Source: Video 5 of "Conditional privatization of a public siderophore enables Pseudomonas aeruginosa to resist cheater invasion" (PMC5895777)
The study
The authors image single P. aeruginosa cells growing in a flow cell with minimal medium, expose them to violet light or antibiotics as stress, and test what pyoverdine (PVDI), a fluorescent iron-binding molecule, does in stressed cells.

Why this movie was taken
It is one of a set comparing strains and treatments under the same light stress. The cells should be the ΔpvdA mutant, which cannot make PVDI but can take it up, with 5 µM purified PVDI added to the medium; the caption does not name the strain, so this is inferred from the text. Stress is 405 nm light, 3.00 mW per square cm. Bright-field (gray) is overlaid with confocal channels: blue, PVDI; bluish green, H2DCFDA, a dye for reactive oxygen species; vermillion (red), propidium iodide, marking damaged cells. The red clock appears to read hours:minutes:seconds and ends near 4 h 40 min, about 20 min between frames. Scale bar listed as 2 µm (4 µm in the related figure; unsure which).

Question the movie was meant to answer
What happens to growth, reactive oxygen species and cell damage in these cells during hours of violet light?

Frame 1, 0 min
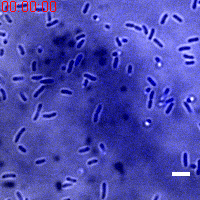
These are single Pseudomonas aeruginosa rods settled on the flow-cell surface, where they can grow and divide on minimal medium. In iron-poor conditions, wild-type cells secrete pyoverdine, which binds Fe3+ outside the cell. The outer-membrane receptor FpvA carries the complex into the periplasm, where iron is released and the iron-free siderophore is recycled to the outside by the PvdRT-OpmQ pump (PMC6954188). Only the iron-free form fluoresces (PMC10873284), so signal inside a cell reports siderophore that has no iron bound. These cells, probably ΔpvdA, cannot make pyoverdine but can import the supplied pool. Violet light is thought to excite endogenous porphyrins and flavins, generating reactive oxygen species that damage lipids and proteins (PMC10101057). Free iron can worsen this through Fenton chemistry, so where pyoverdine sits could matter. H2DCFDA fluoresces once cleaved by esterases and oxidised; propidium iodide enters only cells with compromised membranes.

At the start the population looks intact and little stressed: neither dye shows a signal in any cell. Pyoverdine signal fills the medium. The rods look dark because of the bright-field image; with that allowed for, most carry slightly more pyoverdine signal than the medium beside them, and about a quarter clearly more, so some uptake has probably already happened. Cells are sparse, mostly single or in pairs, a few already constricted at mid-cell, and short round profiles are probably rods attached by one pole. No microcolonies have formed, giving a clear baseline for growth.

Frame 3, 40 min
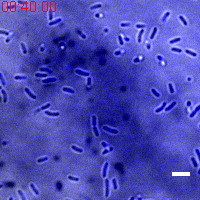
The bacteria are still moving on the surface, and at least some keep growing and dividing, so 40 min of violet light has not stopped cell activity. Many rods have changed position and neighbours, and some have appeared or gone. This probably reflects twitching by type IV pili, in which pili extend, grip the surface and retract, together with attachment and detachment. Rods standing on one pole persist, and others now sit tilted, consistent with this loose attachment. Rods that stayed in place mostly lengthened, by very roughly a tenth per hour, which is slow growth. A long central rod, probably the same one throughout, has shifted, lengthened slightly and developed a deep mid-cell constriction, which suggests that septation is proceeding. Overall cell number has not risen, but exchange with the medium makes it a poor measure of growth.

Pyoverdine is rising modestly in the rods: most carry a little more than the medium, and about two in five now stand clearly above it, against a quarter at the start. As these cells probably cannot make the siderophore, import through FpvA has probably outpaced recycling, although arrival of richer cells could contribute. No cell shows H2DCFDA or propidium iodide signal, so oxidation remains below detection and membranes still appear to exclude the dye. Antioxidant defences such as catalase may be containing the stress.

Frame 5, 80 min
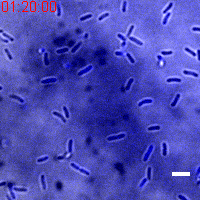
Pyoverdine is now strongly uneven between cells. A few rods, including one long cell and a shorter one near the lower edge, stand out with far more signal than similar neighbours. About two in five rods are clearly above the medium, while the rest have sunk closer to its level. Since these cells probably cannot make the siderophore, the rich ones would reflect uptake through FpvA outpacing recycling by efflux pumps such as PvdRT-OpmQ. Cells keep moving in and out of view, so I cannot tell whether these rods gained signal here or arrived with it.

Growth is slow but present. Two rods that kept their places over 40 min lengthened only a little, while the typical rod in view is about a fifth longer than at the start, although loss of short cells could contribute. Several long cells carry mid-cell constrictions, so division machinery is assembled in some. The constricted central rod is no longer recognisable; it may have split, with its daughters moving off, or detached. About a quarter fewer cells are in view than at the start, so departures outnumber divisions and arrivals, and continued movement still prevents microcolonies forming. No cell shows H2DCFDA or propidium iodide, so neither strong oxidation nor membrane failure is detectable yet.

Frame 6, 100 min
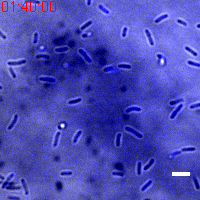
Pyoverdine differences between cells persist, and there is no population-wide rise. A curved rod and the shorter rod near the lower edge, both probably the same cells as before, have shifted only slightly and still carry more signal than neighbours. If so, this is a lasting property of those cells, perhaps a different balance of FpvA import and export, though focus or tilt could contribute. Well over a third of rods stand clearly above the medium, while about a quarter now match it, so having the siderophore available has not led every cell to accumulate it.

Motility continues: many rods have moved, turned or exchanged neighbours, so the cells probably still have the energy to drive their pili, although flow could move loosely held ones. Growth is slow rather than absent. A long rod that kept its place lengthened only a little, but rods in view remain longer than at the start. Their number stays about a fifth below the start, probably because cells leave the surface faster than division and arrival replace them. H2DCFDA and propidium iodide remain undetected, so cells are departing and growing slowly without visible oxidation or membrane failure; light damage or scarce iron could explain the slow growth.

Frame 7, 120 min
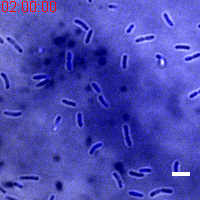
Division is continuing after two hours of violet light. Several long rods carry mid-cell constrictions, and two short rods lying end to end near the centre are probably daughters that have just separated, although their mother cannot be identified and two cells could have met. In a constricting cell, the FtsZ-based division machinery directs new septal wall at mid-cell, so these cells probably still have the energy and precursors to build envelope. The typical rod is now about a third longer than at 0 min, partly through growth and perhaps partly because short cells have left or division is delayed. Cell number has fallen to about two thirds of the start, so cells, including daughters, are probably leaving: nearly every rod has moved or been replaced, while one attached by its pole has stayed.

Pyoverdine remains uneven rather than general. More than a third of rods are clearly above the medium, and about a quarter are close to its level. A curved rod resembling the earlier one remains richer than the medium, but it lies elsewhere, so a lasting difference in that cell is unproven. H2DCFDA and propidium iodide remain undetected, so any oxidative damage is still below what these dyes reveal.

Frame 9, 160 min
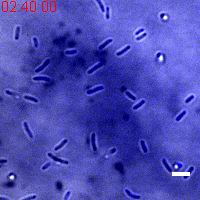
Division is probably being completed under violet light. A wide rod near the top, already constricted at 120 min, pivoted in place and kept its mid-cell constriction at 140 min; by 160 min a rod about half its length lies there. The short rod is probably one daughter, left after the septum split and its sister moved away, though replacement by another cell is possible. Dispersal still hides division in the cell count, which fell to about half the start at 140 min before recovering a little.

More cells are now anchored by one pole than at 120 min: about four stand upright, including the persistent one. Near the lower edge, a rod that lay flat at 120 min has probably tipped up, and a cell has stood there since 140 min. In other work, P. aeruginosa does this early in attachment, using flagella and pili at its poles.

This anchored cell is now the richest in pyoverdine in view. The rod lying there at 120 min was only moderately rich, so if it is the same cell it gained signal, although standing on end also stacks more cell along the line of sight. Two parallel short rods elsewhere differ in signal, and the typical rod now exceeds the medium less than it did in the first hour. H2DCFDA and propidium iodide remain undetected, so oxidation and membrane damage are not yet apparent.

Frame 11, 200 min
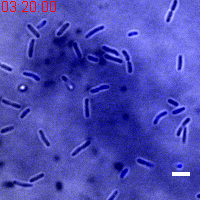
Pyoverdine retention is becoming a lasting property of a few cells while the rest lose theirs and others keep dividing. Most rods now stand barely above the medium; their typical excess is about a third of what it was at 40 to 60 min, although the medium itself has not dimmed. Recycling has probably caught up with import, or growth and turnover have diluted the richer cells. The pyoverdine-richer of the two parallel short rods has stayed while its partner left; it remains bright and has hardly lengthened in 40 min. Another rich cell, probably held by one pole near the lower edge, swung from upright to tilted and back toward end-on. It stayed brighter than flat neighbours even when tilted, so viewing angle alone is an unlikely cause. These cells may hold imported pyoverdine, perhaps in the periplasm, because recycling lags behind uptake; slow growth would also dilute it less.

The central constricted rod, by contrast, kept its place and lengthened by about a seventh since 160 min, with septation still incomplete. A constricted rod at the top has probably become the end-to-end pair now there, suggesting late division. Fewer cells stand upright, so polar attachment is reversible. Cell number has risen little, if at all, since 160 min, and H2DCFDA and propidium iodide remain undetected.

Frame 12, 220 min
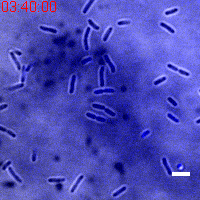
Septation is advancing in the central rod. It has shifted only slightly since 200 min, is a little longer, and now has a sharp mid-cell constriction, so its envelope is probably being drawn in by the FtsZ-directed division machinery. It has lengthened by about a sixth in the hour since 160 min and still has not separated, which suggests slow growth and division, although no unstressed cells are available for comparison. At least four other end-to-end pairs or deeply constricted rods are visible, two of them just below it, so late division is common. A short rod to its right has kept its place without clear lengthening, so growth is uneven.

The pole-anchored cell near the lower edge is still rich in pyoverdine. The rich short rod has left its earlier place, so lasting retention is secure only for the anchored cell. Two other short rods to the right of the central group now carry more signal than the medium, one of them strongly; either could have gained it or arrived with it. Most other rods are only slightly above the medium, and H2DCFDA and propidium iodide remain undetected. Movement and turnover still hide any increase in cell number.

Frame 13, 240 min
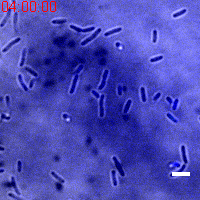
Reactive oxygen species become detectable for the first time, faintly and in one cell. A short rod on the right, settled since 220 min without lengthening, now carries a trace of H2DCFDA signal that was absent there 20 min earlier, so oxidant production has probably begun to outrun its defences after four hours of light. The same rod is richer in pyoverdine than the medium, as it was at 220 min. The bright rod above it could be either of the rich short rods that left their earlier places. The pole-anchored, pyoverdine-rich cell has tipped over and remains bright without H2DCFDA, supporting real retention rather than an end-on view. Propidium iodide remains undetected.

Several late divisions have probably ended in separation. The constricted central rod and the two end-to-end pairs below it have gone, and about half a dozen short rods now lie there and toward the right. Once septal wall is split, daughters are held together by little, so pili or flow could disperse them. That these are those daughters is a guess, because I cannot follow any pair through the split. At the top, two rods still meet at an angle, perhaps a pair just separating. Growth remains uneven: a rod left of the former central cell has kept its place with little lengthening.

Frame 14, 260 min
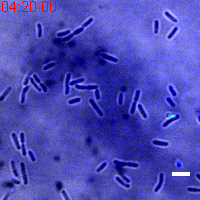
Oxidation is building in a single cell. The short rod on the right that carried a trace of H2DCFDA at 240 min has probably stayed in place and tilted, and its signal has risen about sevenfold in 20 min. It now lies against a dark rod that shows none. Its oxidant production has probably outrun catalase and other defences, though more dye uptake or esterase activity could also raise the signal. A new cell drifting in is less likely, because the signal sits where the faintly positive rod lay. It shows no propidium iodide signal, so oxidation without detectable membrane failure fits best.

Pyoverdine enrichment neither prevents nor predicts this oxidation. The oxidised rod was itself richer than the medium at 220 and 240 min, while the pole-anchored cell, upright again near the lower edge, stays richer still without H2DCFDA. Most rods show little pyoverdine above the medium and no oxidation. Division continues among them, with a deeply constricted rod or end-to-end pair right of centre and a chain of about three near the top. Cell number has climbed back to about four fifths of the start. Cells still move and exchange neighbours, so detectable damage remains local and rare.

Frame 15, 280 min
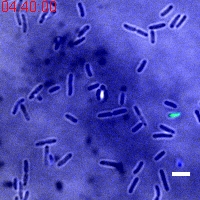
Oxidation has persisted and grown in one cell, but has not spread to others. The H2DCFDA-positive cell is still in almost the same place and is now a short rod filled with signal more than twice as strong, while the dark rod that touched it has moved away. Esterases must have cleaved the dye, and its retention without propidium iodide signal suggests an envelope that still holds. Oxidised dye accumulates, so brightness need not mean a rising rate of oxidant production.

The pole-anchored cell remains rich in pyoverdine without H2DCFDA, so retention alone has not led to oxidation, though each state rests on very few cells. The general pyoverdine excess has nearly gone: most rods are close to the medium, and only about one in ten stands clearly above it. Two long end-to-end pairs, near the centre and upper right, suggest continued division, and the typical rod is about a third longer than at the start. Cell number is close to its value at 260 min and remains below the start. The intense spot among the central rods is probably focused bright-field light. After 280 min, violet light has therefore not produced detectable widespread oxidation or membrane failure.

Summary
These *P. aeruginosa* cells, probably ΔpvdA, cannot make pyoverdine but can import it from the medium. Violet light is thought to excite cellular porphyrins and flavins and generate oxidants (PMC10101057), which antioxidant enzymes counter. At 0 min the cells were intact, and most already carried slightly more pyoverdine signal than the medium, although bright-field darkness hid it. Rods that stayed in place lengthened slowly, and constrictions were present from the start and throughout, with probable completed divisions after 120 min. Cell number fell to about half by 140 min, then recovered to about four fifths by 260 to 280 min, probably because departure first outran and then nearly balanced division and arrival.

Modest pyoverdine enrichment was broadest at 40 to 120 min, when about two in five rods stood clearly above the medium. It then faded to about one in ten by 280 min. One pole-anchored cell stayed rich from 140 to 280 min. H2DCFDA appeared faintly in one short, pyoverdine-enriched rod at 240 min, rose about sevenfold by 260 min and more than doubled again by 280 min. Propidium iodide never appeared. The last frame, stamped 5 h, repeats the 280 min image, so nothing is known after that.

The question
The movie answers it largely, for the cells that stayed in view. Growth and division continued slowly: stationary rods lengthened by very roughly 10 to 20% per hour, an estimate biased toward cells that did not move. Detectable reactive oxygen species were late and rare, in one cell from 240 min. No cell showed propidium iodide entry, so membrane failure was not seen. Damaged cells could still have detached unseen, and damage that spares membranes would be missed. Two companion movies look very different by 280 min. Without pyoverdine signal, about half the cells are H2DCFDA-positive; in another, listed as more damaged despite added pyoverdine, most cells carry H2DCFDA or propidium iodide signal. The contrast fits a benefit of supplied pyoverdine that depends on something besides its presence in the medium, perhaps uptake. Strains are inferred, each condition is one field, and no unlit control is available.

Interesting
First, rods became longer: the typical rod was about a third longer at 120 and 280 min than at 0 min, and the longest about 40% longer at the end. This could reflect growth, loss of short cells, or delayed division. An SOS response to DNA damage is possible but less favoured, since one blue-light study found no DNA degradation in P. aeruginosa (PMC10101057). The difference is fairly secure, its cause is not; measure segment lengths with and without light, using an SOS reporter and a recA mutant.

Second, early pyoverdine enrichment faded in most rods while the medium stayed as bright, yet one anchored cell kept it. Recycling may catch up with import, growth may dilute it, or cellular pyoverdine may bind iron and lose fluorescence. A small part of the general excess may come from the overlay, but equally dark debris shows none. I saw no relation between rod length and enrichment. Track immobilised cells, measure pyoverdine against elongation, and compare fpvA and pvdRT-opmQ mutants.

Third, the oxidised cell was itself pyoverdine-enriched beforehand, while the richer anchored cell stayed free of H2DCFDA. It may have weaker antioxidant defence, or simply more dye loading or esterase activity. The signal is certain, its cause is not. Combine a genetically encoded redox sensor with a katA reporter and follow whether such cells later admit propidium iodide.

